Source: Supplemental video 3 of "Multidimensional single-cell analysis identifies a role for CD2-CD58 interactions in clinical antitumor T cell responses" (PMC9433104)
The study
The authors use time-lapse imaging microscopy in nanowell grids (TIMING) to follow individual human CD19-specific CAR T cells, measuring their movement, killing of tumour cells and cytokine secretion, and relate this behaviour to the genes and proteins the same cells express.

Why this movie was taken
It is one of a pair of example movies (with video 2) illustrating how T cells were sorted by their own movement, in an assay without tumour cells; cells of each class were then picked for single-cell transcript profiling. One T cell, shown in blue, sits in one square nanowell on a grey background. The T cells were labelled with the dye PKH67; that blue is a display colour for this dye is likely but not stated. Images every 5 min; the printed clock (hh:mm) runs from 00:00 to 05:55, although the text gives 3 h for the profiling experiment. Playback is 1000x. Scale bar 10 µm.

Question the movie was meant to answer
How do the position and shape of a single CAR T cell in a nanowell behave over time when no tumour cell is present?

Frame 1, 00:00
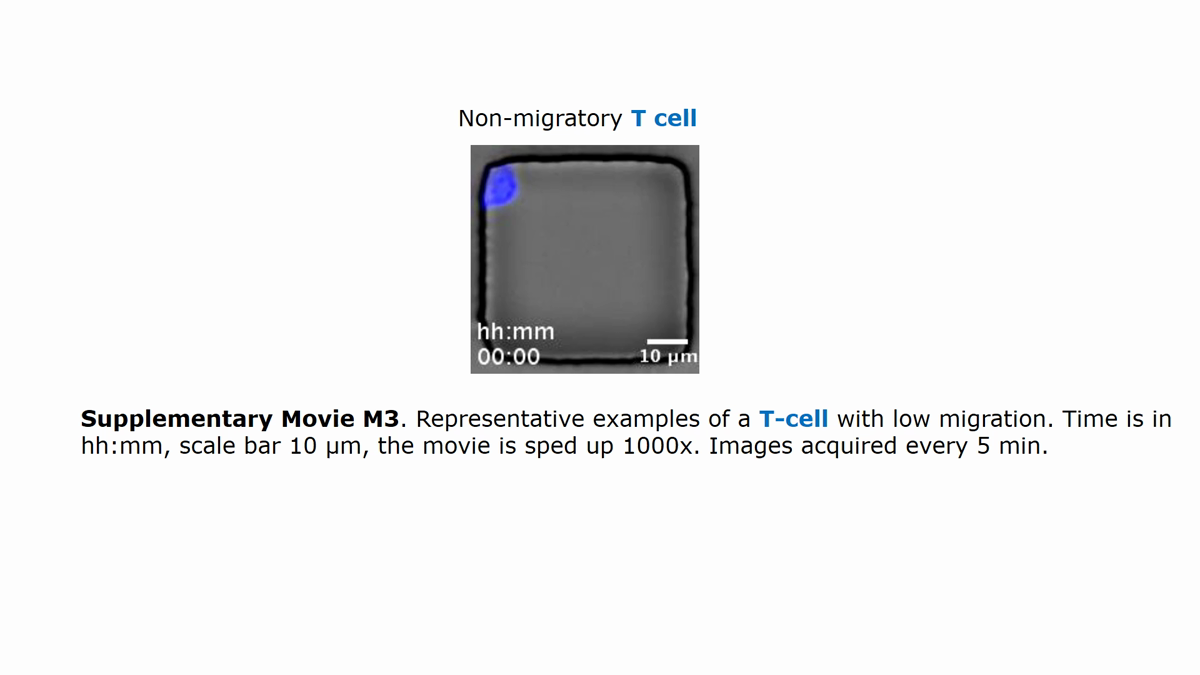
The system is a single human CAR T cell, engineered to recognise CD19 but shut in a nanowell about 50 µm wide with no CD19-bearing tumour cell to engage. In other work, T cells crawl in an amoeboid way: actin polymerisation pushes out a leading edge, myosin II contracts the rear uropod, and a polarised cell can cover several micrometres per minute. Such movement needs no antigen, so an isolated cell reveals its own motile drive, set by its activation state, cytoskeleton and metabolism. The authors' caption already classes this cell as low-migration; the movie tests whether it stays put and whether its shape stays quiet too, since a cell can remodel its cortex without travelling. Images 5 min apart will miss brief protrusions.

At the start the T cell sits in one corner of the well, touching both walls, with most of the floor open to it. It measures roughly 8 by 11 µm, compact and slightly angular, with flatter sides along the walls and a rounded free side. It shows no clear lamellipodium or uropod, so it is probably weakly polarised, or moulded by the corner. The label, probably the membrane dye PKH67, fills an intact outline. One frame cannot show whether the cell is resting, adherent or merely pausing.

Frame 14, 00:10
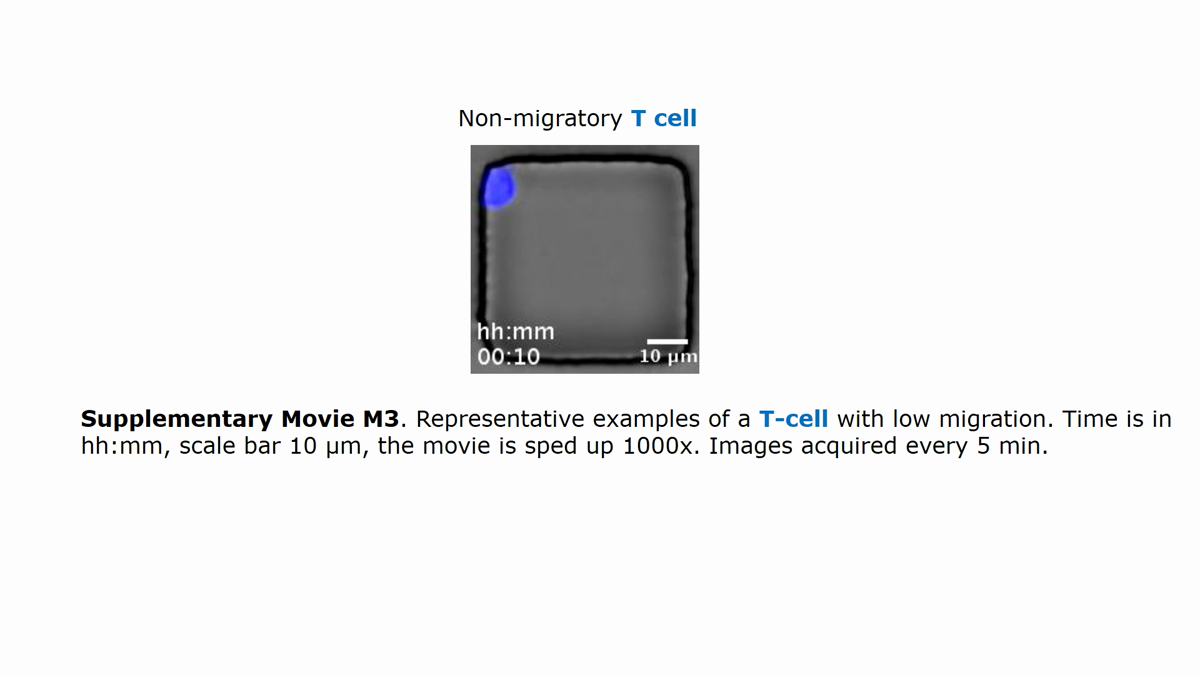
The CAR T cell keeps its place in the corner and makes only a small change of shape. Over 10 min its body stays against the same two walls, whereas a crawling T cell at several micrometres per minute could have crossed much of the well. This is early support for low motility, though a pause is still possible.

The outline barely differs at 5 min, but by 10 min the cell is smoother and more oval: its free side has drawn in by under 1 µm, and the angular end along the side wall has rounded off. Cortical actomyosin tension probably pulled the edge in, with no protrusion elsewhere to move the cell forward. A slight tilt or focus change could give part of this effect, so it is weak evidence for active remodelling. The rounding does suggest that the earlier angularity was not fixed entirely by the corner. The label still fills an unbroken outline, with no blebs or fragments to suggest death.

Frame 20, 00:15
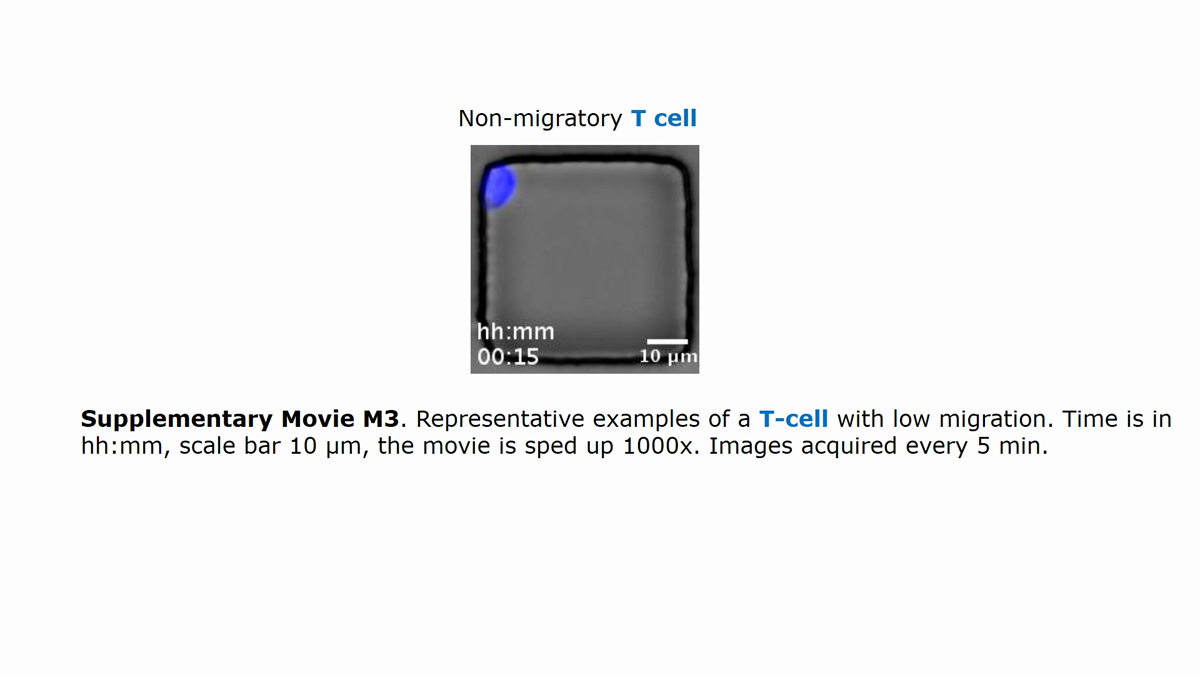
The CAR T cell is remodelling its outline slightly while staying lodged in its corner. In these 5 min its free side goes from an even oval to a lopsided one: it is fuller near the end wall and drawn in lower down, so the cell tapers along the side wall. The edges shift by only about 0.5 µm, and the body still touches both walls.

The rounding noted at 00:10 has therefore not continued toward a sphere. The cortex is probably redistributing, with local actomyosin contraction on the lower flank and cytoplasm or weak actin growth filling out the upper one. A slight roll of the cell against the walls would look similar. The taper might hint at polarity, but no leading edge extends onto the open floor, so it produces no travel. The fine mottling inside the cell belongs to the transmitted-light image, because the label is displayed close to its ceiling over most of the cell; it probably shows granules and thickness and says little about where the dye is.

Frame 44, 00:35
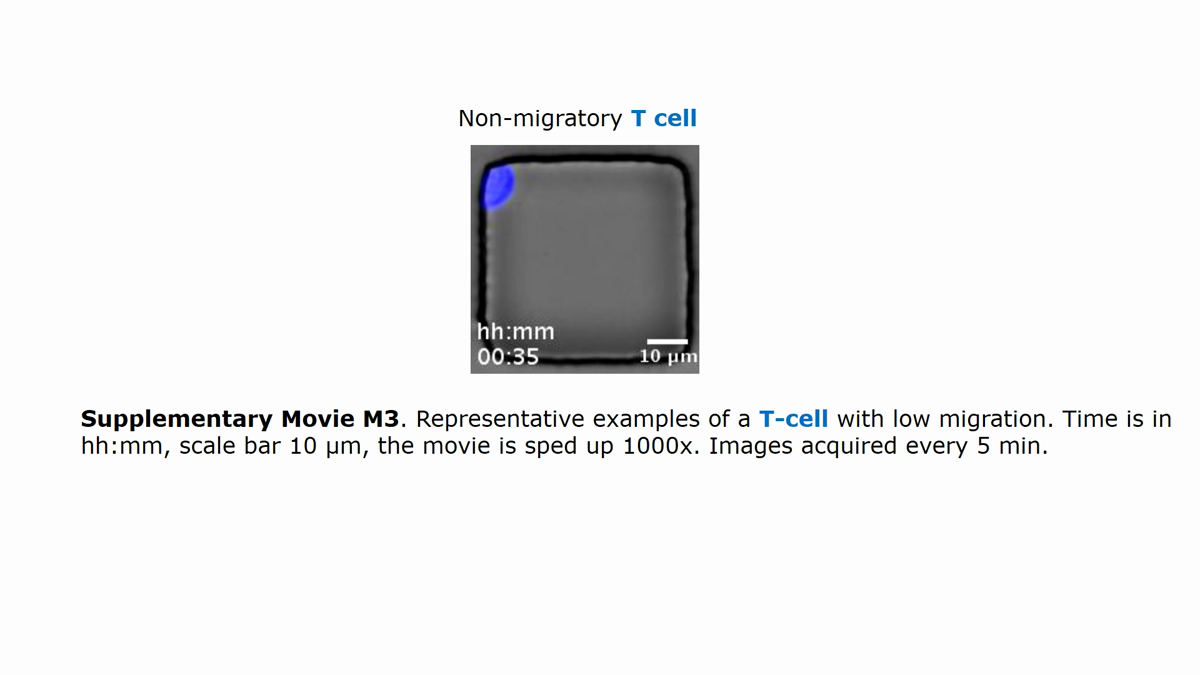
The CAR T cell stays lodged in its corner for another 20 min, while its cortex relaxes and then reshapes around the same spot. From 00:20 to 00:30 the cell is blunter and the taper seen at 00:15 is largely gone. Between 00:30 and 00:35 its lower end reaches about 1 µm farther along the side wall while the body narrows by about 0.4 µm, so the taper returns, with flat faces on both walls and a smooth, arced free side.

Lengthening and narrowing together, with the projected area almost unchanged, fit a real redistribution of the cell better than a focus change, which would blur every edge alike; a small roll remains possible. The taper can vanish and return within 20 min, which weakens the idea that it marks developing polarity. A smooth arc against flat walls is what cortical tension would give a soft cell pressed into a corner, perhaps helped by adhesion to the walls, which this movie cannot test. No leading edge reaches the open floor, so a brief pause is becoming less likely. The intact, still labelled outline shows no sign of death.

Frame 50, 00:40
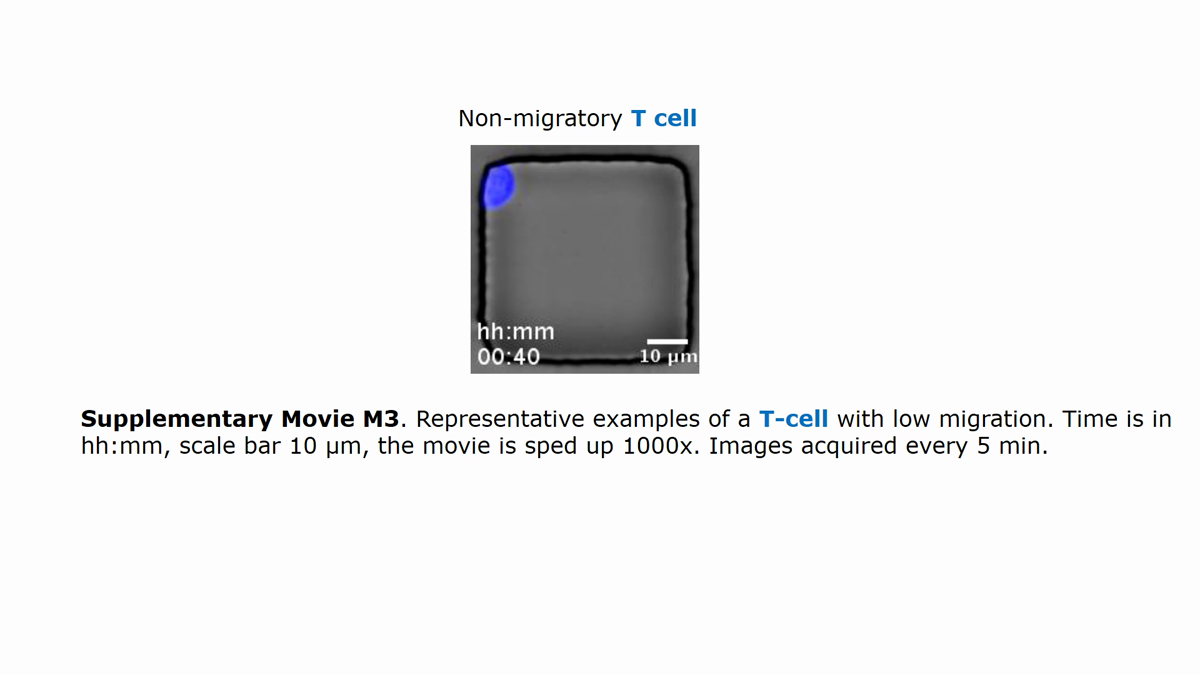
The CAR T cell does not visibly move in these 5 min: it keeps contact with the same two walls, and its free side remains a smooth arc with no protrusion onto the open floor. The lower part of that arc looks marginally fuller than at 00:35, but the difference is well under 1 µm and no larger than the earlier back-and-forth shifts, so I would not count it as a shape change. Its lower end still holds the reach along the side wall gained by 00:35.

After 40 min, the cell is therefore holding both its place and its overall form, as expected if cortical tension and wall contact are balanced and no stable leading edge has been established. The movie cannot yet tell low intrinsic motility from a cell held by the corner.

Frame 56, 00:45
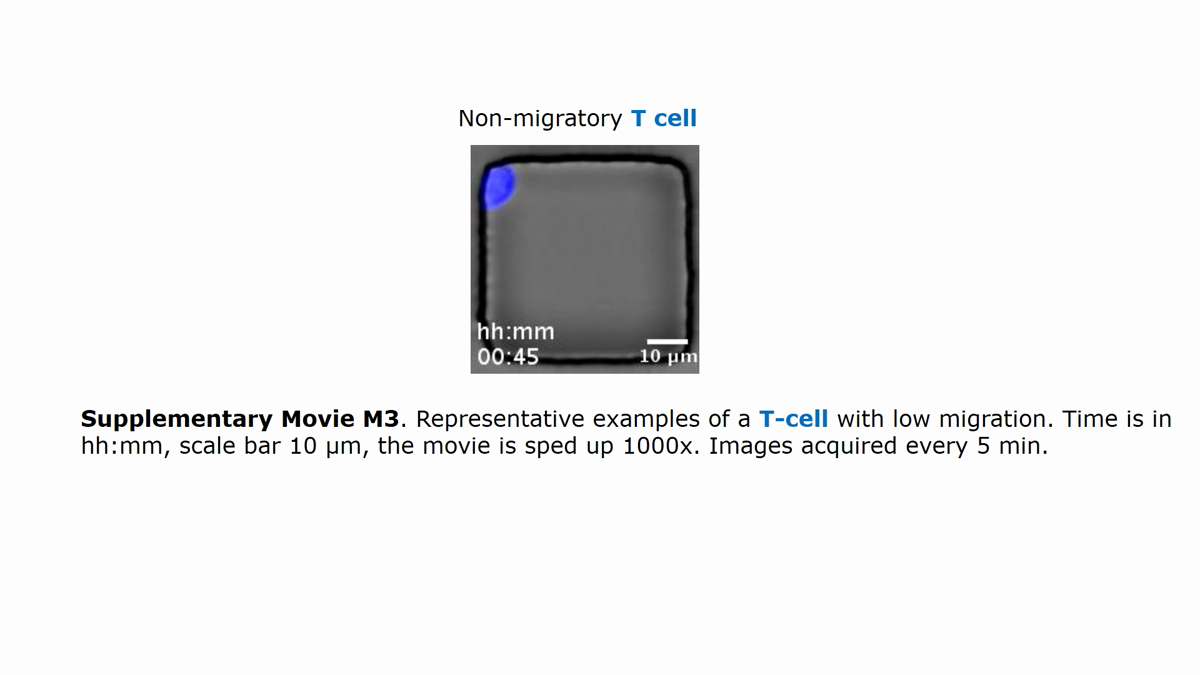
The CAR T cell stays wedged in its corner and only shifts its outline slightly. Its free side is now a little fuller and squarer where it meets the end wall, while the lower flank slopes more directly to the side wall, so the cell again tapers along that wall. The edges move by well under 1 µm, and both wall contacts persist.

This resembles the lopsided form at 00:15, which later disappeared. Its return suggests that the cell drifts among a few similar shapes rather than building a lasting front and rear. Slow fluctuations in cortical tension, with cytoplasm shifting toward the end wall, could probably do this; a small roll or focus change remains just as possible. The cell extends no protrusion onto the open floor, so any cortical activity is still not being converted into travel.

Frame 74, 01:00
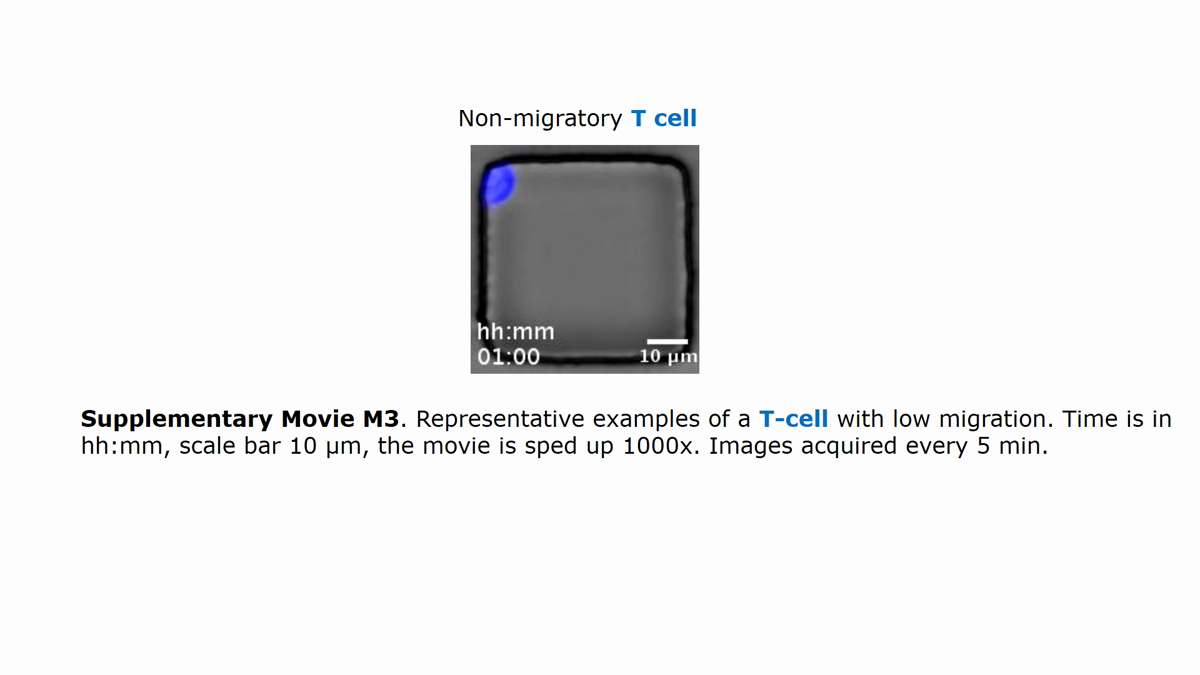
The CAR T cell draws itself in slightly toward its corner and still does not travel. Over these 15 min its lower end shortens by roughly 1 µm along the side wall, mostly by 00:50, and the taper seen at 00:45 gives way to a blunter, rounder form. The contact with the end wall and the farthest reach of the free side end up hardly changed, so this is a change of shape rather than displacement.

Cortical actomyosin tension probably pulled in the lower flank, and no opposite protrusion turned that contraction into movement. The change is at the upper end of the earlier fluctuations, so a small roll could still contribute. The taper has now come and gone twice, which further weakens the case for stable front–rear polarity. The cell looks patchier in transmitted light inside an intact outline; uneven thickness or granules could explain this, and there is no blebbing to suggest death.

After an hour, low motility looks sustained, although the corner may help hold the cell.

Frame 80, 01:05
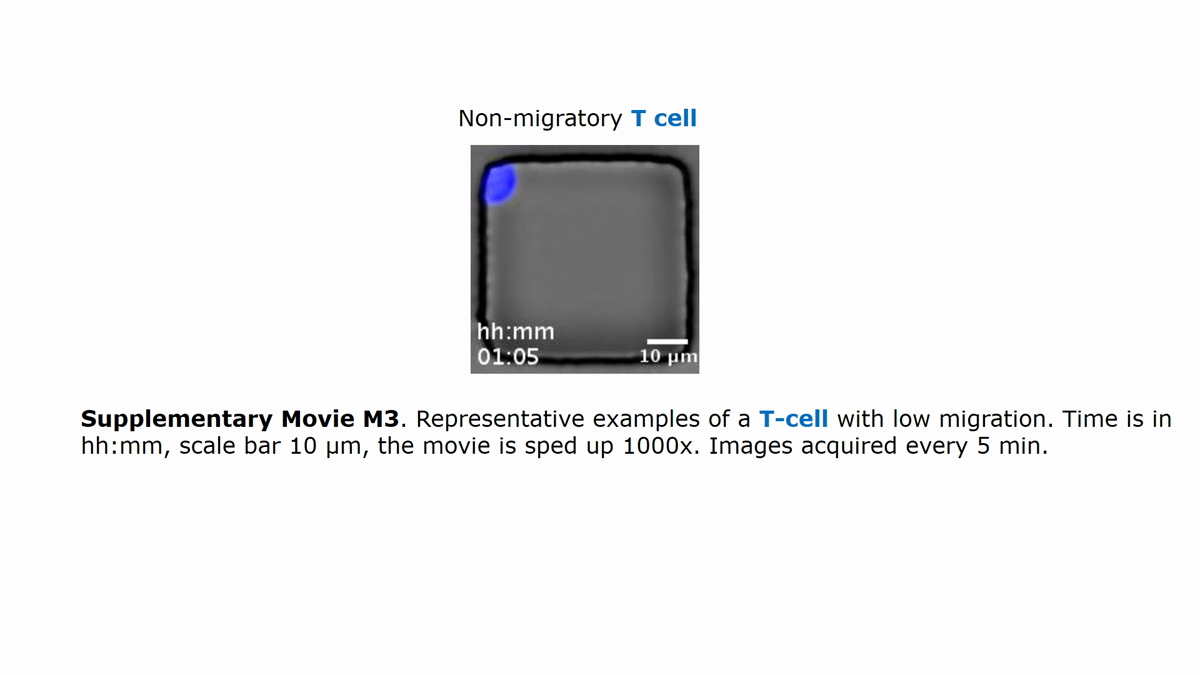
The CAR T cell holds its corner and makes no clear move. Its free side bulges only about 0.3 µm farther over the floor and along the end wall, so the cell is marginally fuller there, but this is within its earlier back-and-forth range. The lower end has neither re-extended along the side wall nor shortened clearly further. The retraction seen by 01:00 was therefore not the start of crawling; cortical tension has probably settled again around a compact shape.

The patchiness seen in transmitted light at 01:00 has faded within 5 min, so a small change in focus or in the cell's tilt explains it better than a lasting internal structure. The outline stays intact, with no stable leading edge, so low motility continues, still without separating weak intrinsic drive from retention by the corner.

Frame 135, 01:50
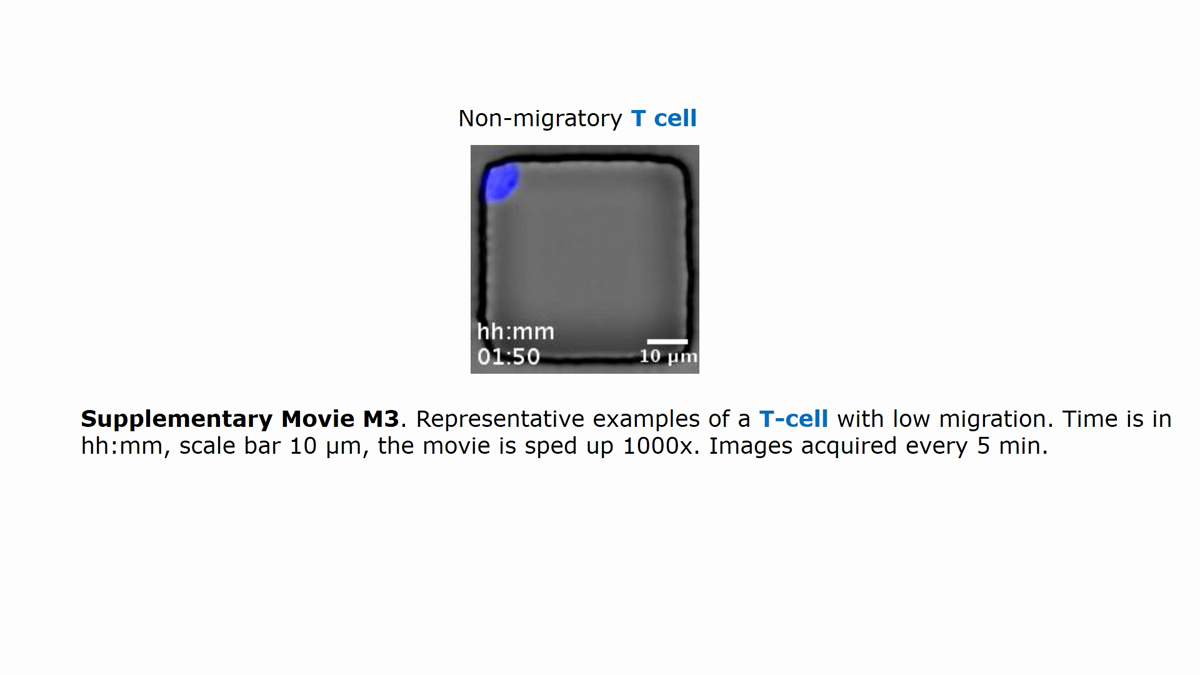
The CAR T cell redistributes its body around the corner without leaving it. Over 45 min it spreads about 1 µm farther along the end wall and draws its lower end back by 0.7 µm along the side wall, so its free side becomes a slanted face across the corner. It is still rounded at 01:20 and more angular by 01:25; most of the exchange falls between 01:20 and 01:40, and the cell keeps the broader, lopsided form from 01:30 to 01:50.

This recalls the lopsided shapes of 00:15 and 00:45, but now the lower end is retracted, the long axis has swung some 15° away from the side wall and the form has lasted at least 20 min. Loss at one end matched by gain at the other, with only about 3% change in projected area, makes a focus change unlikely as the main explanation. Cortical contraction along the lower flank probably pushed cytoplasm toward the end wall, perhaps with weak actin-driven spreading there; a slow roll of the cell could look the same. Both wall contacts persist and no leading edge reaches the open floor, so the cell's shape is mildly dynamic while its position stays almost fixed. The intact, labelled outline gives no sign of death.

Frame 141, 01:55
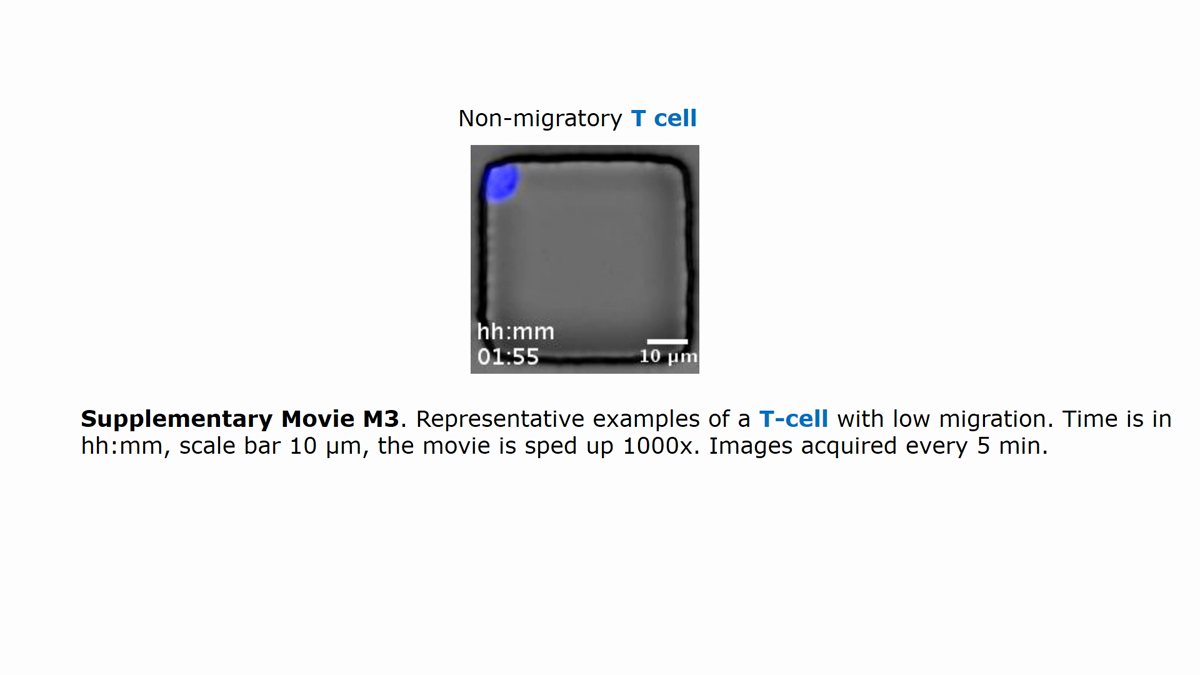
The CAR T cell relaxes partway out of its lopsided form and still does not travel. In these 5 min the slanted free side fills out on its lower flank by about 0.5 µm, while the edge along the end wall draws back by a similar amount or less. The cell is therefore rounder and more even across the corner, and its lower end stays at about the same place on the side wall.

The spread along the end wall seen by 01:50 has not grown into a leading edge. Cortical tension probably evened out and let cytoplasm return to the lower flank, although a small roll or focus change could look the same at this size. The lopsided shape lasted longer this time but is again softening, which supports slow drift among similar shapes over stable polarity. Both wall contacts and the intact labelled outline persist, so after nearly 2 h the cell's position remains steadier than its shape.

